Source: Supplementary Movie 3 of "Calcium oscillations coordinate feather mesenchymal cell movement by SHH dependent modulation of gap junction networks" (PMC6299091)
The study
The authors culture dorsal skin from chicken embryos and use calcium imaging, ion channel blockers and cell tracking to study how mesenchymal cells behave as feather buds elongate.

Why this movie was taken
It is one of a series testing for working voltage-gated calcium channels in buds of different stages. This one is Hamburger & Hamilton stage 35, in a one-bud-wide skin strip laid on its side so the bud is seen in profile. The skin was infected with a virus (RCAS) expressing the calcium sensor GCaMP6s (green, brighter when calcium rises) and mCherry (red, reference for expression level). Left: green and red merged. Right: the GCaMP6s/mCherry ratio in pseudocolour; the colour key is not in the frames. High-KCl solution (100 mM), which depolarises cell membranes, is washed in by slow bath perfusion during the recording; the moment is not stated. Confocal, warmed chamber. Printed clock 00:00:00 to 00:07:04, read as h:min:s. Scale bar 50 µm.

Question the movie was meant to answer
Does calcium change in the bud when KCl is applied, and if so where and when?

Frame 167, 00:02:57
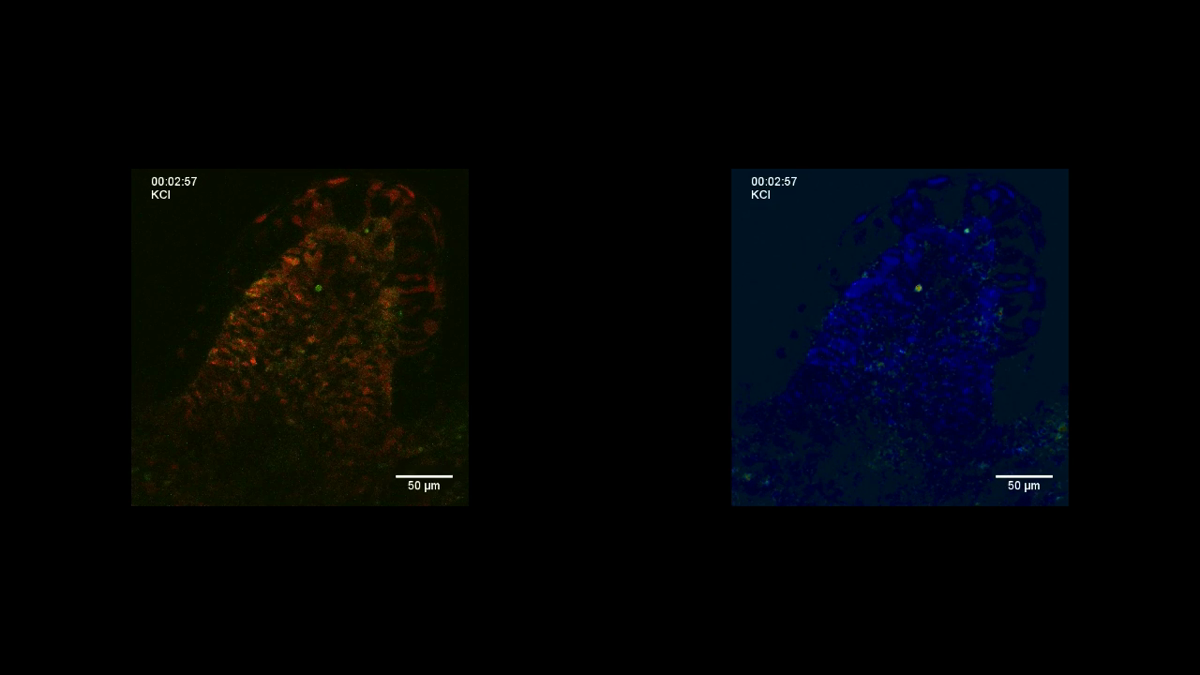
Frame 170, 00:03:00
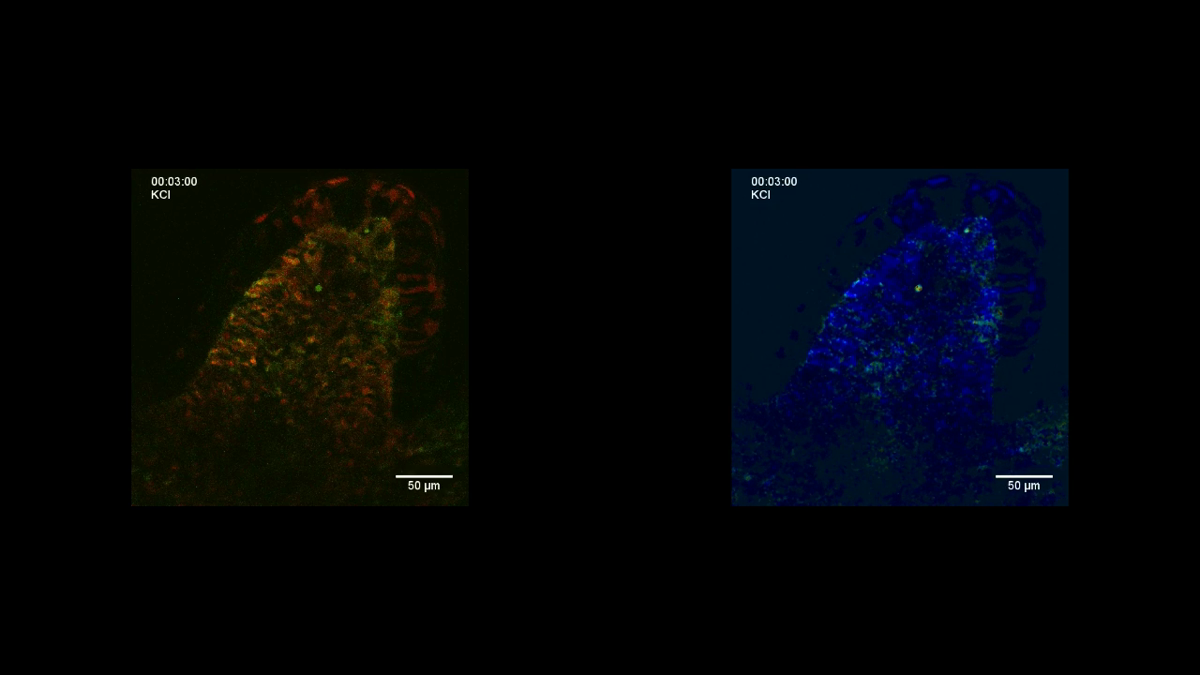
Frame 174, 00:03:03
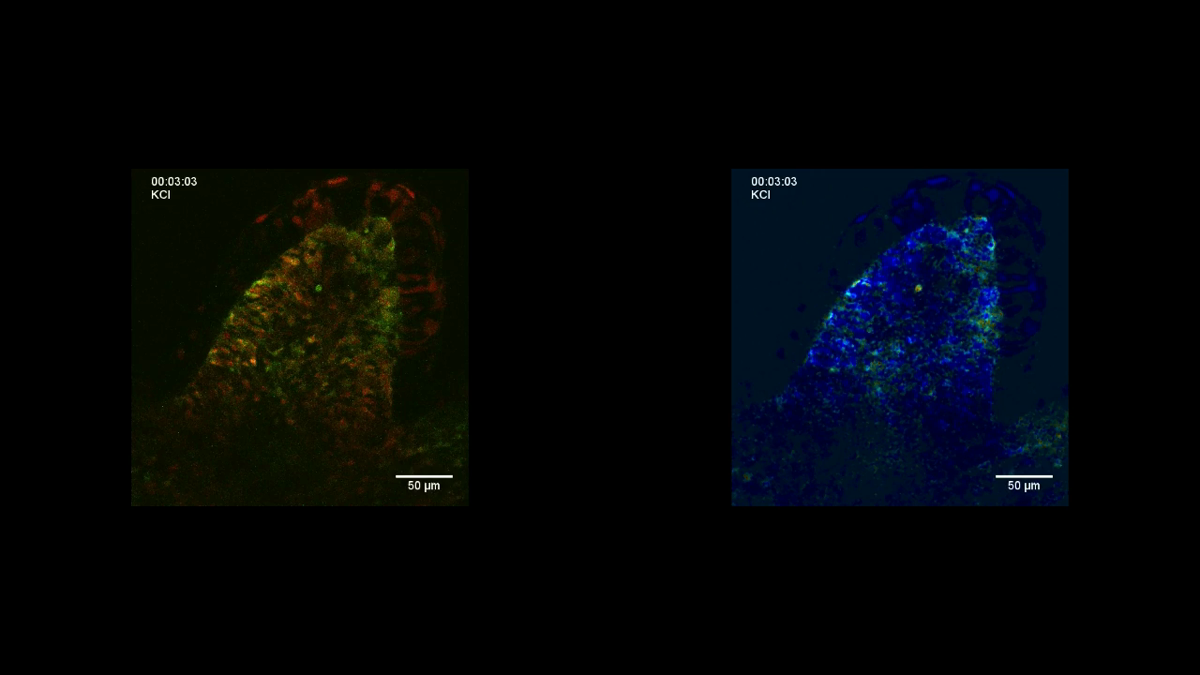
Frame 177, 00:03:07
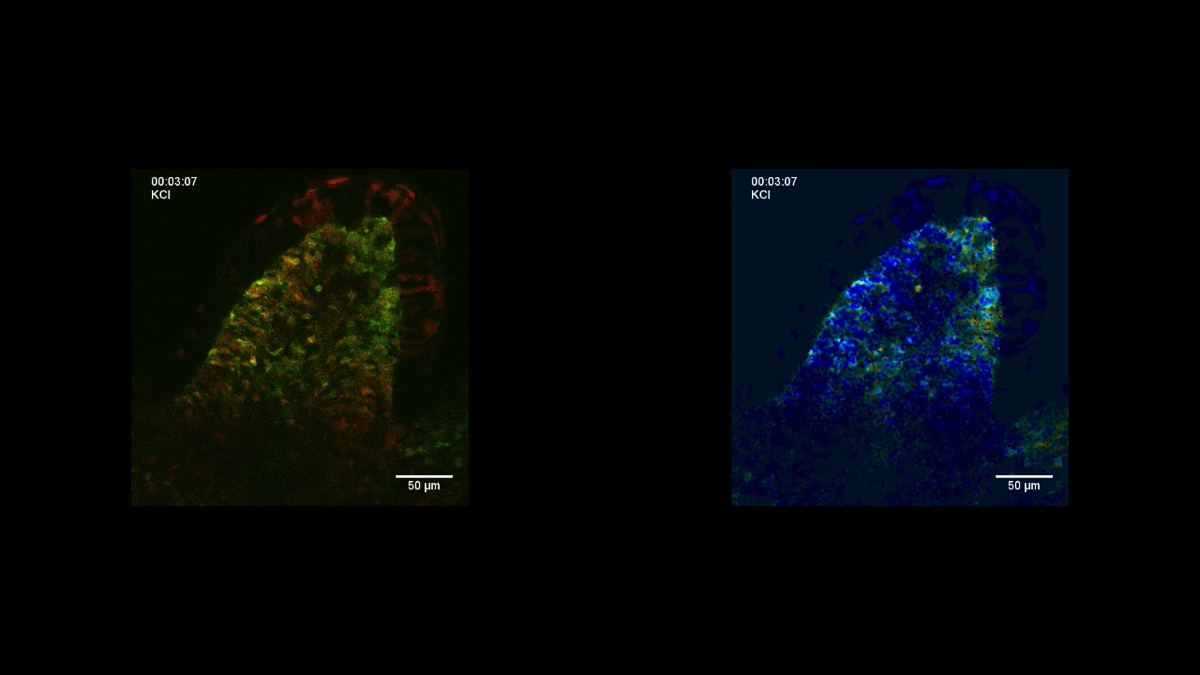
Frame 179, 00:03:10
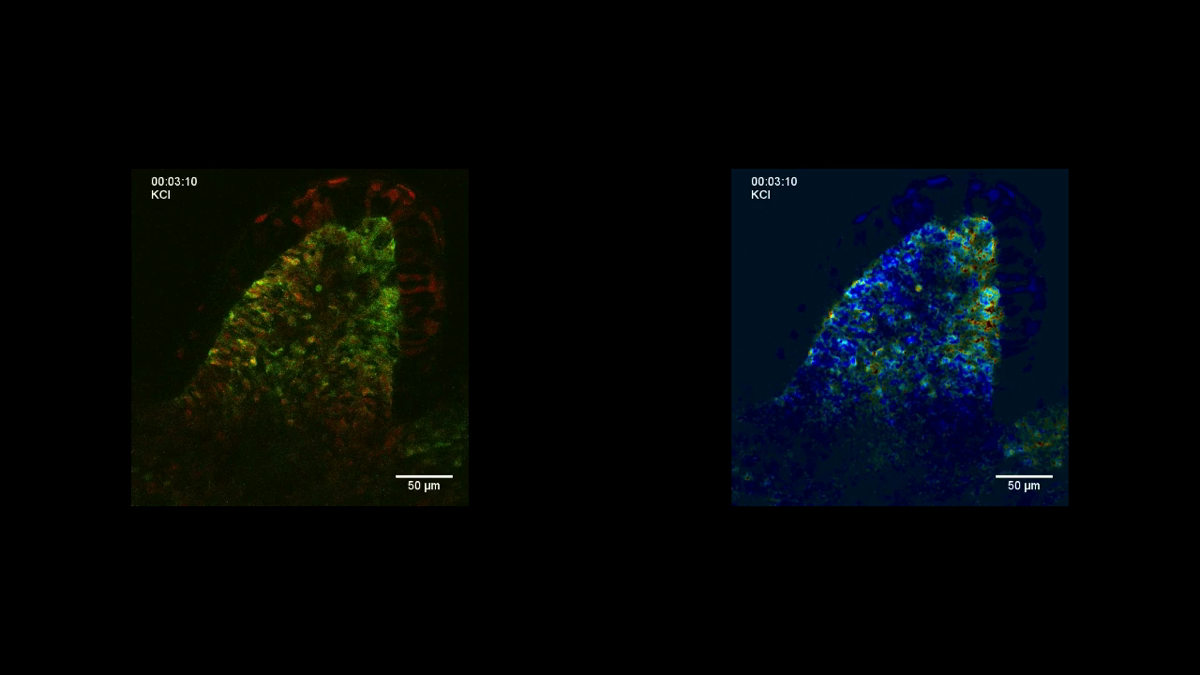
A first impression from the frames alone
Calcium response is graded toward the posterior margin, although posterior cells do not respond first. Seen: anterior edge, mid-core and posterior patches appear almost together at 2:57-3:00, and my notes put half-height slightly earlier on the anterior side and mid-core. The posterior margin then rises much further (six- to seven-fold in ratio against about four-fold), and GCaMP6s itself brightens in a well-labelled posterior cell. Follows: early potassium arrival on the posterior side cannot explain the larger rise. Inference: channel number, resting potential, coupling or buffering is probably polarised across the bud. In the companion stage 34 bud the response was largely limited to the posterior rim, so competence may spread forward as the bud ages while a bias remains. The axis is inferred from bud shape.

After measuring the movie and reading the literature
Rear feather-bud cells respond more, not sooner
When this feather bud is depolarised with potassium, calcium rises about twice as much on its rear side as on its front side although the rear does not start first, and three other buds mounted the same way show the same bias, but its cause was not tested.

A feather bud leans backwards and its mesenchyme is asymmetric before it elongates. Is calcium entry on depolarisation asymmetric too, or does one side meet the potassium first? The deciding tests (turned strip, local potassium, ionomycin calibration) are absent, so the cause stays open.

Recomputed from the green and red channels, the whole H&H35 mesenchyme responds, but unevenly. The posterior third rises 47.6 green units against 25.0 anteriorly; per mCherry the difference is 2.15-fold (CI 1.92-2.41), and peak over baseline is 6.4 against 4.2. The reader's numbers hold. Posterior blocks reach 20% of peak 3-4 s later, and absolute signals rise together. That is one or two scans, so 'no posterior lead' is safer than 'anterior leads'. The claim that the mid-core is early holds only for the proximal core.

The bias per mCherry appears in 4 of 4 strips: about sevenfold at H31, sixfold at H34, twofold in both H35 strips. Evidence against generality: in the H35 explant it is 1.27-fold with raw rise larger on the left, and in the second H35 strip fold over baseline is nearly equal at the two ends and highest in the middle. Later posterior onset is significant in 1 of 4 strips; two others lean the other way, within error.

Could the sensor create it? The authors feared so, because mCherry is often higher anteriorly. In this bud mCherry is similar, the gap survives matching, response scales nearly linearly with mCherry, and the anterior decays faster, not slower as buffering predicts. In other movies the scaling is less than linear, so buffering is not excluded generally.

The reader said early posterior arrival cannot explain the larger rise. For this bud I agree. Dose may still differ: flow direction is unstated, exchange takes up to 2 min, and all strips are shown one way round. Polarised entry, coupling or handling is the best inference (about 60%). Posterior-distal Connexin-43 and STIM1, and the nifedipine and gap-junction blocks, make it plausible without identifying the cause.

Novelty is low. Fig. 2b-d pictures the bias, captions name posterior mesenchyme at H31 and H34, and spontaneous oscillations expand from the same zone. What remains is measurement by region: matched mCherry, onset and decay. The shorter anterior response occurs in 2 of 2 H35 strips, but decline under KCl in only one, so washout may explain it.

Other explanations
1. Earlier potassium arrival posteriorly: contradicted in 1 of 4 strips (main, posterior 3-6 s later); in the other 3 neither shown nor excluded, since two point estimates favour posterior by about 2.4 s. For the main bud about 3%.
2. Higher or longer local K+ posteriorly (flow, cut face, epithelial barrier, washout): equal start does NOT exclude equal dose failing; the later posterior peak and fall would fit. Against: anterior already declines before the label ends in the main bud, and the bias occurs in 4 of 4 separately mounted strips. But all are shown in the same orientation and flow direction is not stated. About 18%.
3. Sensor buffering in the anterior (the authors' concern). Against in the main bud: mCherry similar (31.9 against 28.3), difference survives matching, slope of log dG on log mCherry 0.90 left and 0.93 right, anterior decays faster. For it: slopes are lower elsewhere (Movie 14 0.72 and 0.52, Movie 5 0.80 and 0.56, Movie 2 left 0.01 at near-noise signal), so compression at high expression cannot be dismissed generally. About 9%.
4. Sensor ceiling, compression or display gamma: ratio recomputed from raw colours; clipping would shrink the bias; gamma unknown. About 5%.
5. Resting Ca2+ and cooperative sensor response exaggerating a modest difference: likely affects size. About 5% as main cause.

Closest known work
PMC6299091 (opened; the source, nearest): pictures the same bias, captions name posterior mesenchyme at H31/H34, and reports spontaneous oscillations starting posterior-distally and expanding anteriorly at about 1.7 um/min, with Connexin-43/STIM1 patterned likewise. Left as new: only measurements by region (size at matched mCherry, onset, decay), not a new phenomenon.
PMC11161087 (opened at matching passages): connexin expression maps in feather buds; no KCl calcium test in those passages.
PMC5904127 (abstract only): GCaMP perturbs L-type channels; caveat on sensor load.
Searches 26, 27, 31, 35, 37 returned no other feather depolarisation map.

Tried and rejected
Strict 9-px mask failed on dim H34; replaced by hand-drawn mesenchyme polygons. First H34 background box overlapped the 'KCl' label, giving false steps at 120 and 240 s; moved, so only a check is used for H34. Epithelium ROI stopped the first script. Rejected as sole cause in the main bud: earlier posterior K+, mCherry difference, clipping, bleaching. My earlier wording that anterior cells decay 'during KCl' in both H35 strips was too wide and is narrowed to one. Blocker movies were not opened.

